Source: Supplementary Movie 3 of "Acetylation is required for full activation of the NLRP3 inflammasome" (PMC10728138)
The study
The authors ask whether chemical modification of NLRP3, a protein that forms inflammasome complexes in response to danger signals, affects its behaviour. They test a mutant, K24R, in which lysine 24 is replaced by arginine so that this site cannot be acetylated.

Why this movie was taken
It is one of three live recordings of COS-7 cells expressing GFP alone, GFP-tagged normal NLRP3, or GFP-tagged K24R NLRP3; by its caption and the file order this one is K24R. Cells were transfected, then treated with nigericin (10 µM), a pore-forming toxin used to activate NLRP3; imaging started immediately afterwards. Green is the GFP tag and reports where the mutant NLRP3 is; no other structure is labelled. Single panel, Zeiss Axio Observer 7 microscope, 37 °C. One image every 5 min for 2 h (25 frames); the printed clock runs from 0 to 120 min. Field about 150 × 140 µm; scale bar 20 µm.

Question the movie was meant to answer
Does the distribution of K24R NLRP3-GFP within the cells change after nigericin, and if so how, when and where?

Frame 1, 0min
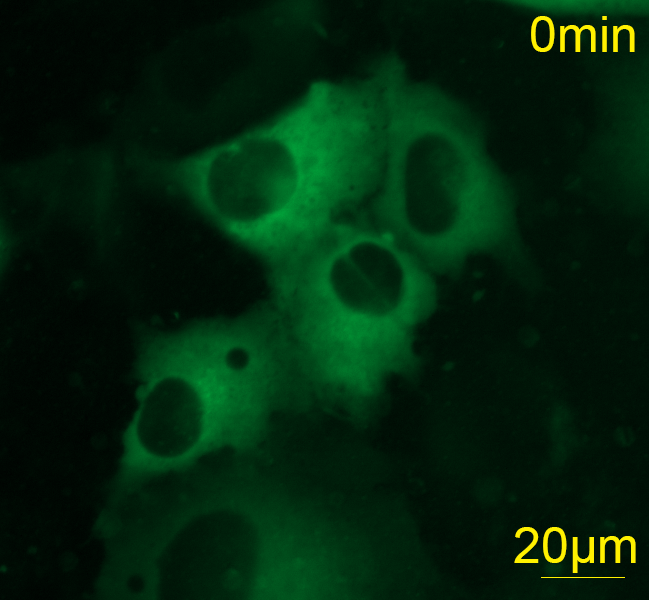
These are COS-7 cells, monkey kidney fibroblast-like cells that, as far as is known, lack most of the inflammasome machinery, so the movie isolates where NLRP3 itself goes rather than the cell death it triggers in macrophages. In other work, nigericin acts as an ionophore exchanging K⁺ for H⁺. The resulting potassium loss and disturbed Golgi and endosomal traffic draw NLRP3 onto PI4P-rich membranes, where it forms puncta; in some cells it is then carried to the microtubule-organising centre. Lysine 24 lies in the pyrin domain, which passes the signal to ASC. Arginine keeps the positive charge but cannot be acetylated, so the test is whether the mutant still relocates.

At the start, K24R NLRP3 is spread through the cytoplasm and largely kept out of the nuclei, which stand out as dark ovals; the full-length fusion is probably too large to diffuse freely through nuclear pores. The central cell's nucleus is crossed by a thin line of signal, probably cytoplasm in a deep envelope fold or between two lobes. A round vacuole in the lower-left cell also excludes the protein. Small brighter patches touch two nuclei, but no cell shows distinct bright puncta. Expression differs between cells, as expected after transient transfection.

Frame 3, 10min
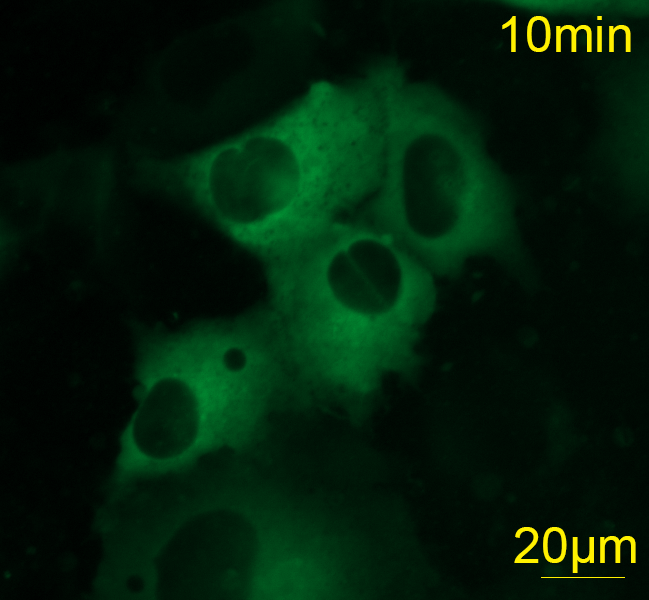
K24R NLRP3 has not clearly relocated after 10 minutes of nigericin: it remains diffuse in the cytoplasm, outside the nuclei, and no puncta have formed. The large bottom cell is the one to watch: a hazy bright zone beside its nucleus, there from the start, stands out slightly more from its surroundings, though cell thickness could explain so small a change. The compartments may already be responding. In the upper-left cell, small round holes that exclude the protein, only faintly present at the start, are clearer and more numerous by 5 minutes and still more so at 10. They are probably endosomes, lysosomes or Golgi-derived vesicles swelling as K⁺/H⁺ exchange upsets their ion balance and draws in water, although a small focus shift could also sharpen them. The mutant does not visibly coat their rims. The other cells show little of this, and the large vacuole in the lower-left cell is about the same size.

The upper-left nucleus now shows a distinct notch where a brighter patch lay, so that patch was probably cytoplasm in an envelope fold rather than a protein cluster. The modest dimming also affects cell-free areas, so it does not by itself show protein loss.

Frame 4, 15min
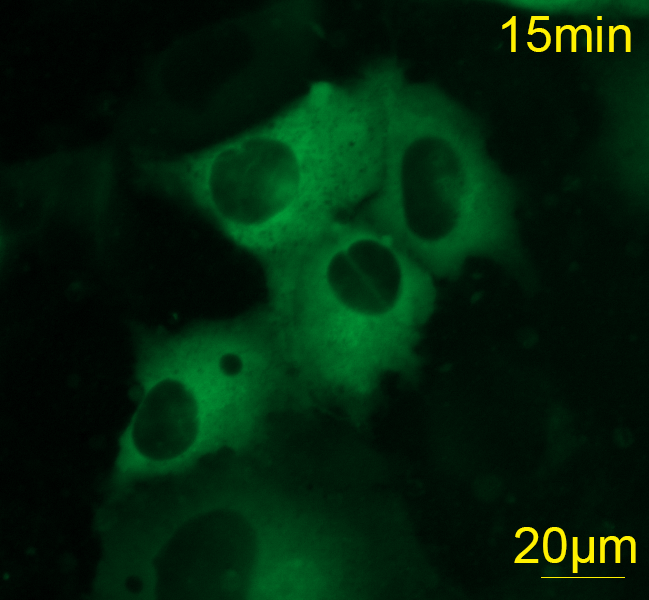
K24R NLRP3 still forms no puncta after 15 minutes of nigericin, and in most cells it remains spread through the cytoplasm with nuclei excluding it. The large bottom cell is an early exception: the bright zone beside its nucleus has become stronger relative to nearby cytoplasm and is starting to show an edge. It is smooth, so it could be slight gathering of the mutant on a Golgi or centrosome-region membrane, or simply thicker cytoplasm. The slightly brighter area beside the central nucleus was already there and is probably thickness. At this stage, the absence of puncta cannot distinguish a slow response from a blocked one.

In the upper-left cell, the small compartments that exclude the protein persist but have not grown into large vacuoles. Many now look finer and more streaked than round, so continuous swelling is less likely; organelle movement or a small focus shift could explain the change. The large vacuole in the lower-left cell has shifted by roughly 1.5 µm relative to its nucleus without clearly enlarging, and the mutant still does not coat its rim.

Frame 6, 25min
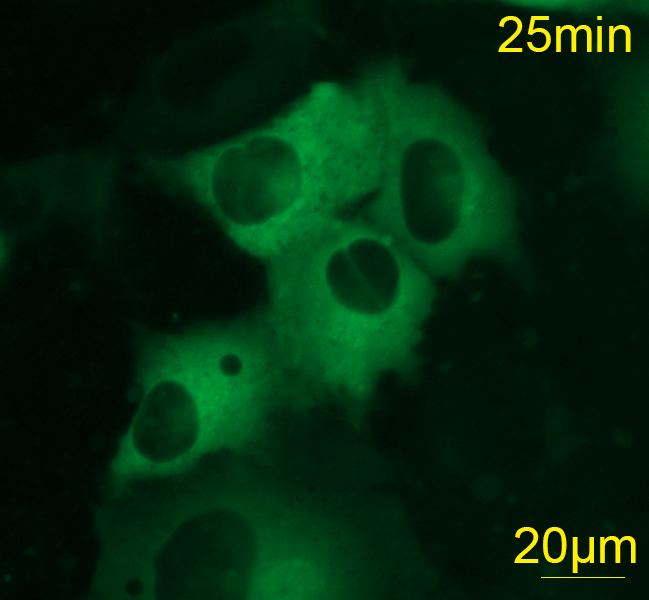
K24R NLRP3 is beginning to gather beside one nucleus at 25 minutes. In the large bottom cell, the juxtanuclear zone is now a defined patch with its own edge, about 1.6 to 1.7 times as bright as cytoplasm just outside it, against about 1.4 at the start. It is still smooth, so thicker cytoplasm may contribute. A smaller bright area beside the right-hand nucleus is clearer too. Elsewhere the mutant stays dispersed, without puncta, and nuclei exclude it. In other work, NLRP3 on Golgi-derived membranes after nigericin is usually scored at 60 to 80 minutes (PMC11392533, PMC9402428), so this is early. In the matching movie of normal NLRP3, however, grainy juxtanuclear clusters are already clear in some cells by now.

The central cell has a finely mottled region beside its nucleus, with small gaps like the excluded compartments in the upper-left cell. These are probably crowded organelles; the grain between them is too weak to call recruitment. The large vacuole in the lower-left cell has no coated rim.

The cleft where the three upper cells meet is more distinct, perhaps because their edges have drawn back slightly, though focus could sharpen it too. The cells show no rounding or lysis.

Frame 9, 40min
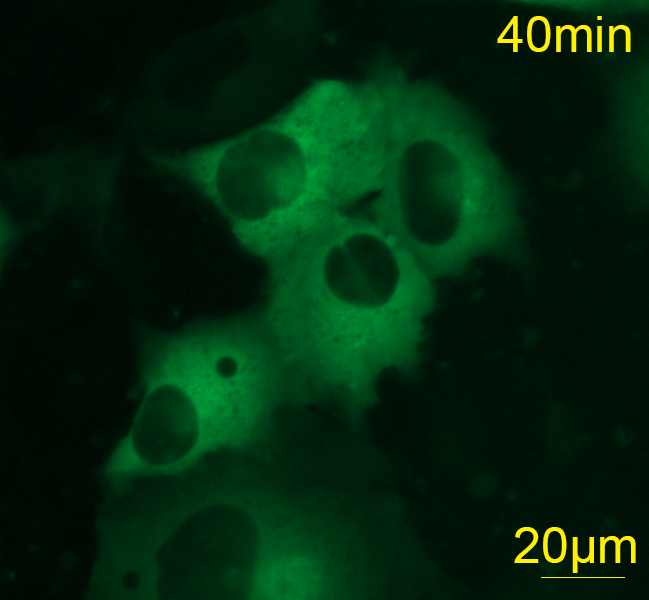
K24R NLRP3 keeps accumulating beside the large bottom cell's nucleus while the cells' internal compartments respond more widely. The bottom cell's patch has brightened steadily since the start, now about 1.75 times its surroundings, and is beginning to look mottled. A brighter area beside the right-hand nucleus persists. In the other cells the mutant stays dispersed, with only a few slightly brighter flecks below the central nucleus, too weak and irregular to call puncta. Recruitment therefore seems under way in one cell, with most mutant still free.

Small round compartments that exclude the mutant become clearer from 30 to 40 minutes. They are coarser and more separate in the upper-left cell, and can now be seen in the central and lower-left cells and faintly in the right-hand one. Their spread across cells and persistence over successive images revive gradual swelling of endosomes, lysosomes or Golgi-derived vesicles, which the 15-minute note judged less likely. Nigericin's ion exchange would explain it, but without an organelle marker or untreated cells this remains a guess. The mutant does not visibly coat them.

The upper-left nucleus loses its upper notch and gains a shallow lower indentation, perhaps through envelope remodelling or slight rotation. The cells remain spread.

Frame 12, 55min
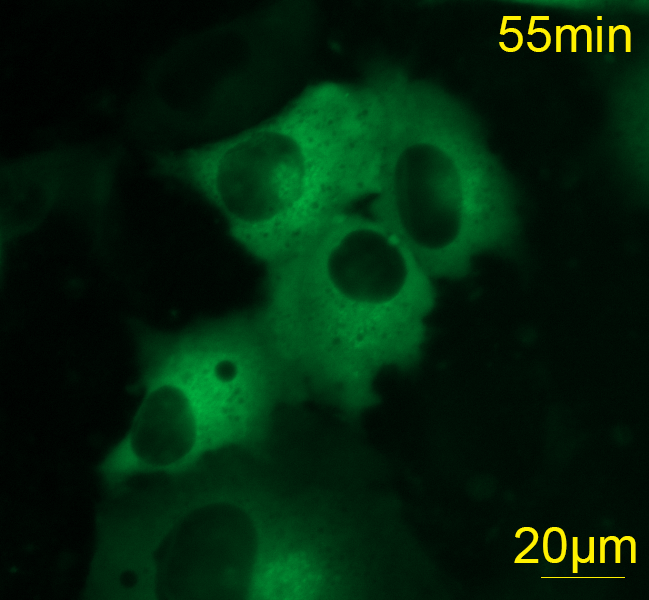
K24R NLRP3 is now visibly granular where it gathers in the large bottom cell. By 50 to 55 minutes its juxtanuclear patch, about twice as bright as nearby cytoplasm, breaks up into coarse grains, which uneven thickness alone would not explain well. The mutant is therefore probably binding clustered Golgi or endosomal membranes there. The right-hand cell's juxtanuclear patch also stands out more, while most mutant elsewhere stays dispersed. The small bright patch touching the central nucleus has been there from early on and is not a response.

The excluded compartments keep coarsening. In the central cell, a few holes below the nucleus become larger and more distinct, and the upper-left and lower-left cells also hold darker, more separate ones, consistent with swelling or fusion of endolysosomal or Golgi-derived vesicles. They show no clear rims of mutant.

The central nucleus loses the line crossing it between 45 and 50 minutes and has a smooth outline by 55, favouring an envelope fold over two separate lobes. A comparable line appears along the right-hand nucleus by 55 minutes, so folds both open and form, perhaps with cytoskeletal tension or rotation.

A brighter, mottled area over the upper-left nucleus contains the same small holes, so it is probably overlying cytoplasm rather than nuclear entry.

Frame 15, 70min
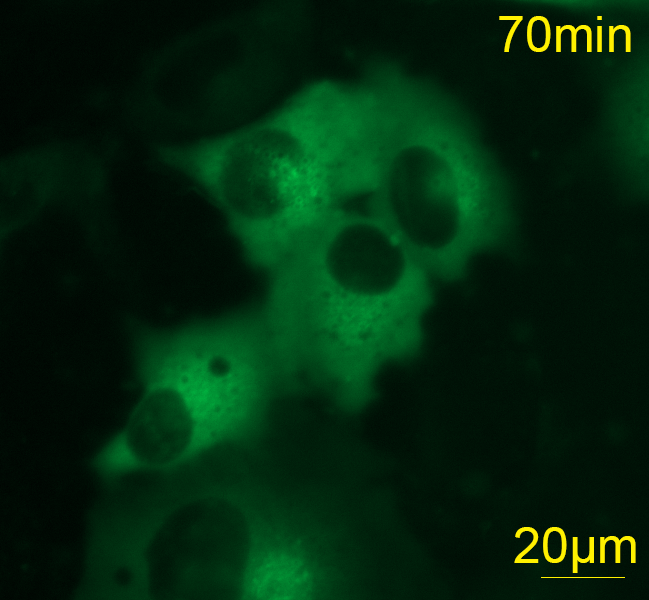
K24R NLRP3 now has grainy juxtanuclear concentrations in more than one cell. The large bottom cell's patch, granular since about 55 minutes, is brighter still, more than twice its surroundings, and keeps brightening through focus changes. In the upper-left cell, bright flecks among small excluded compartments emerge beside and over the nucleus at 65 minutes and sharpen by 70. A weaker granular area lies below the central nucleus, and the lower-left cell has similar texture. The mutant is probably gathering on Golgi or endosomal membranes. For the upper-left cell this is less certain: the cell margins blur at the same time, so the focus has probably moved to a higher plane, revealing thick cytoplasm between crowded organelles. One or two compartments in that zone show a faint bright rim, but most have none, and most mutant stays dispersed.

The excluded compartments are sharp throughout the upper-left cell at 60 minutes, then fade from its outer cytoplasm while remaining near the nucleus. They may have moved inward, but the focus change could account for this too. That cell's lower-left margin has drawn in slightly, perhaps an early contraction; no cell has lysed.

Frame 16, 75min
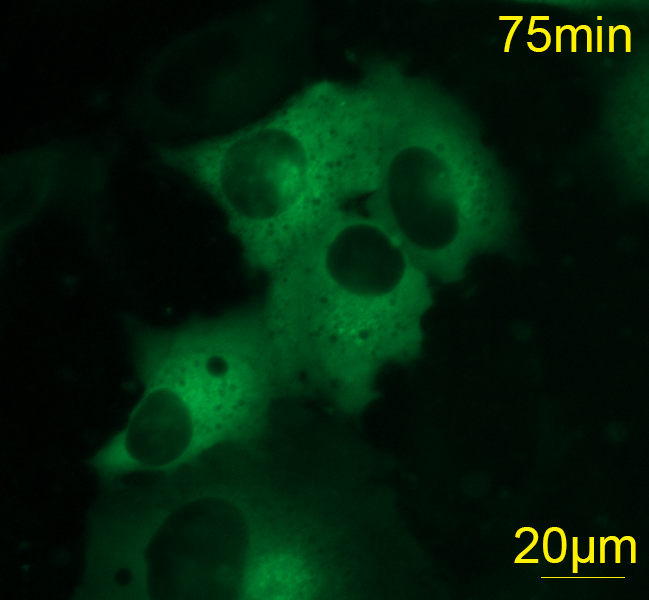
K24R NLRP3 remains gathered beside the large bottom cell's nucleus at 75 minutes. As the focus returns to a lower plane and cell margins sharpen, that granular patch stays as strong as at 70 minutes, so focus does not create it. In the upper-left cell, by contrast, the grainy patch beside and over the nucleus softens into a hazy brightness, and the complete nuclear outline can be traced through it. The material therefore lies above the nucleus, where thick, organelle-packed cytoplasm and membrane-bound mutant are hard to tell apart. It is nevertheless somewhat brighter, relative to that cell's outer cytoplasm, than in the similarly sharp 60-minute image.

Small compartments that exclude the mutant are again sharp throughout the upper-left cell, out to its margins, so the inward movement suggested at 70 minutes now looks like a focus effect. They are also clear and more numerous in the central and lower-left cells, consistent with sustained vesicle swelling under nigericin, and mostly have no obvious coat.

Below the central nucleus, a few compact bright flecks lie among the larger holes. They may be early recruitment to endosomal or Golgi membranes, or cytoplasm squeezed between vacuoles. The line along the right-hand nucleus is gone.

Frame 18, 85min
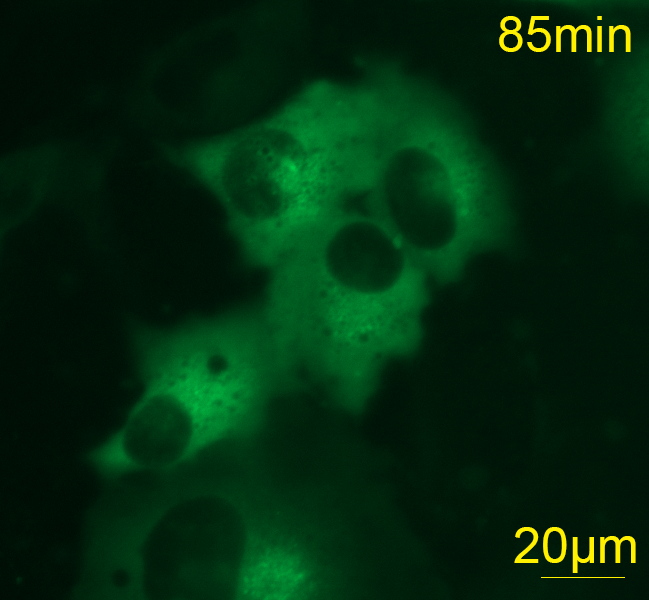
K24R NLRP3 keeps concentrating in the large bottom cell, where the juxtanuclear patch separates into many small dots by 85 minutes while cytoplasm beside it dims. Loss of mutant from the surrounding pool would produce both, though local thinning could contribute. This many-dotted cluster resembles the pattern in which other work finds NLRP3 on Golgi-derived vesicles without ASC (PMC9402428), but no marker here identifies the membrane.

The upper-left cell is harder to read. Its patch beside and over the nucleus sharpens again at 80 and 85 minutes just as the cell margins blur and the outer holes fade, repeating the 65 to 70 minute pattern, so a higher focal plane reveals much of that grain. The patch has also become brighter relative to the rest of the cell, so some accumulation is likely. A few round, excluded compartments, some faintly rimmed, appear over that nucleus, supporting cytoplasm lying above it rather than nuclear entry.

The flecks below the central nucleus soften into finer grain among holes that remain, so that site is still uncertain. Most mutant stays dispersed, and the cells remain spread and intact.

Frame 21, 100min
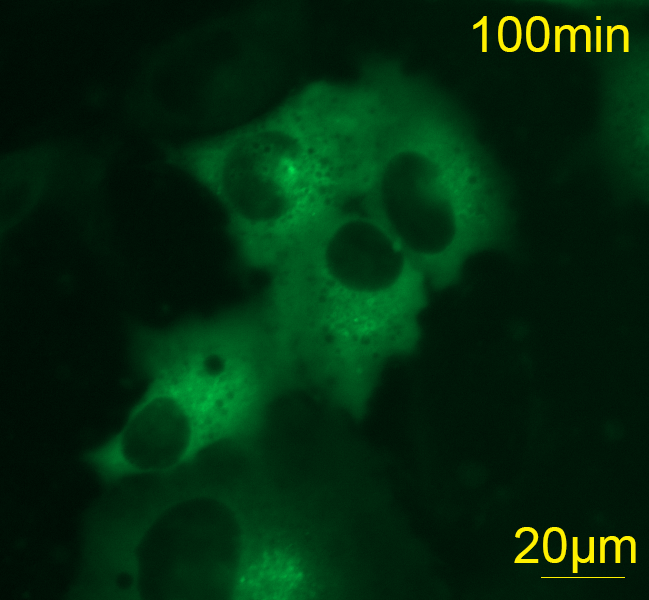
K24R NLRP3 is concentrating in several juxtanuclear zones, though most of it stays dispersed. The large bottom cell's cluster resolves into clearer dots by 100 minutes. Below the central nucleus, compact flecks are clear at 90 minutes and still present at 95 and 100, despite the focus rising again, although individual flecks cannot be followed at five-minute spacing. The upper-left cell's patch forms a compact bright spot that is visible in both lower and higher planes. These are probably Golgi or endosomal membranes carrying mutant; cytoplasm squeezed between organelles may add to the grain in the central and upper-left cells.

The upper-left patch stays at one side of its nucleus, which looks kidney-shaped when the patch is bright, but at 90 minutes the rounded outline can still be followed around it. The patch therefore mainly overlies the nucleus rather than filling a true hollow. The right-hand nucleus looks indented in the same way. Golgi and centrosome often occupy such one-sided zones.

The excluded compartments are more numerous and distinct in the central cell at 90 minutes than at 75, and most still lack a coat. No cell lyses or forms a single dominant NLRP3 speck.

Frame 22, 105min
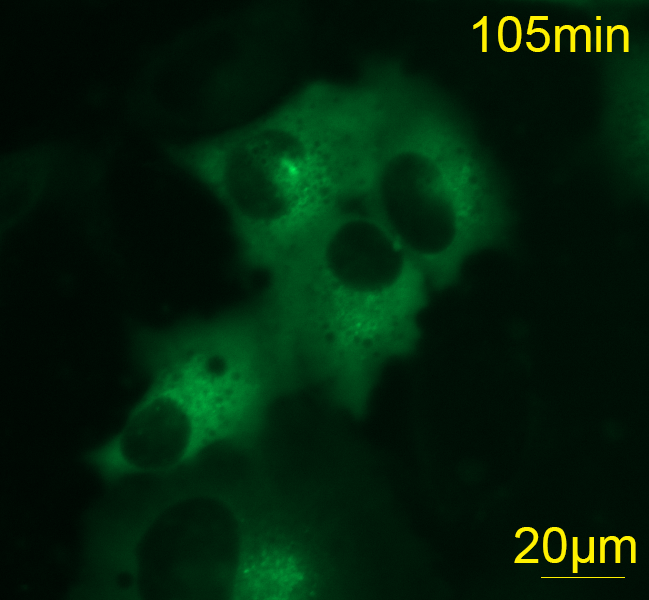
K24R NLRP3 keeps the same pattern at 105 minutes, with the juxtanuclear zones standing out more as the surrounding signal dims. The large bottom cell has the clearest cluster, now many separate bright dots beside the nucleus. The brightest spot in the field is a short, compact streak at the side of the upper-left nucleus, and brighter grain also fills the cytoplasm beside the right-hand nucleus.

One such zone per cell, on one side of the nucleus, fits the Golgi and centrosome region, where part of the mutant is probably bound to membranes. At this still-high focal plane, cytoplasm squeezed between crowded organelles could contribute to the weaker grain in the other cells, but it explains the bottom cell's discrete dots poorly. Below the central nucleus the flecks have rearranged, as expected for either moving organelles or the gaps between them.

The excluded compartments, including the lower-left vacuole, neither grow visibly nor gain obvious coats, and the cells stay intact.

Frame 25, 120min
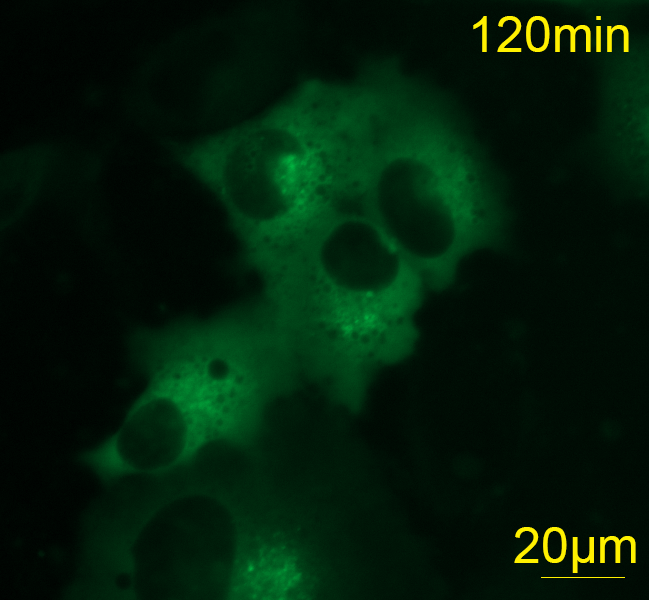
K24R NLRP3 ends the two hours partly gathered beside nuclei, with much of it still dispersed. Below the central nucleus, compact flecks brighten into a tighter cluster by 115 minutes and remain at 120. They do so while holes are sharp across the upper-left cell, so a high focal plane does not explain them well. The upper-left cell's patch softens at 110 minutes, then resolves into several flecks by 120, and the large bottom cell keeps the most distinct cluster of dots. The mutant is probably partly bound to Golgi or endosomal membranes there, though cytoplasm between crowded organelles could still contribute.

Most excluded compartments remain uncoated; a few near the upper-left nucleus have faint bright rims at 115 minutes. The large lower-left vacuole is slightly smaller than at the start. The central nucleus has become slightly concave where it faces its right-hand neighbour, perhaps through compression. All cells remain spread and intact, with no dominant speck.

In the matching movie, normal NLRP3 forms much brighter, more compact juxtanuclear clusters. The K24R response is weaker in this comparison, but one field of each cannot separate the mutation from differences in expression or imaging.

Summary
In other work, nigericin exchanges K⁺ for H⁺, and the resulting potassium loss and disturbed Golgi and endosomal traffic draw NLRP3 onto membranes. Here, K24R NLRP3 starts dispersed through the cytoplasm and largely outside the nuclei. The large bottom cell responds first: a hazy zone beside its nucleus brightens steadily, becomes a bounded patch by 25 minutes, looks granular by 55 and resolves into dots from 85. The upper-left and central cells follow from about 65 to 75 minutes, at first confounded by focus shifts, and have compact flecks by 115 to 120. Meanwhile small compartments that exclude the mutant appear in the upper-left cell within 10 minutes, spread to most neighbours by 40 and keep becoming clearer until about 90 to 110, probably because endolysosomal or Golgi-derived vesicles swell. Most have no visible coat, though a few show faint rims late. Much mutant stays dispersed, and no cell visibly lyses or forms a single dominant speck.

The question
Yes, partly: K24R NLRP3 redistributes gradually, beside the nucleus, but incompletely and at different times in different cells. In the large bottom cell the patch rises from about 1.4 times its surroundings at the start to 1.6–1.7 at 25 minutes and 2.5 or more at 120, and its fine grain more than doubles. It is weaker and later in the upper-left and central cells, where focus and crowded organelles leave onset uncertain; the right-hand cell brightens beside its nucleus without comparable new grain, and the lower-left cell is unclear. In the matching movies, free GFP forms no granular cluster, although shape changes also raise its brightness over the thick cell centre, so grain is better evidence than brightness. Normal NLRP3 is grainy beside some nuclei by 20 to 25 minutes and forms much brighter, compact clusters. Loss of acetylation at lysine 24 may therefore slow or weaken relocation without abolishing it, but one field of each, with unknown expression, cannot prove this. The membrane is unidentified.

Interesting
First, most swollen-looking compartments stay uncoated while flecks form beside them. NLRP3 may bind a different membrane, and similar holes appear in cells with free GFP, so they do not require NLRP3. I am fairly sure of the lack of coat on most, less of their identity or cause. Lysosome, endosome and Golgi markers with a PI4P probe, with and without nigericin, would test it.

Second, the large bottom cell has dim cytoplasm yet the earliest and clearest cluster, at a site already brighter at the start. Recruitment may not simply follow expression level, and may build on an existing Golgi-centrosome zone; in bright cells, a large free pool could also hide the same recruitment. Confidence in the cluster is good, in the reason low. Confocal stacks with a co-expressed inert cytoplasmic marker would test it.

Third, nuclear folds come and go: the central nucleus loses its line between 45 and 50 minutes, while the right-hand one shows a line at 55 to 65 that is gone by 75. The upper-left nucleus looks kidney-shaped late, but mainly because bright cytoplasm overlies it. Cytoskeletal or osmotic forces may act on the envelope; a nigericin effect is a guess. Lamin imaging with untreated controls would test it.

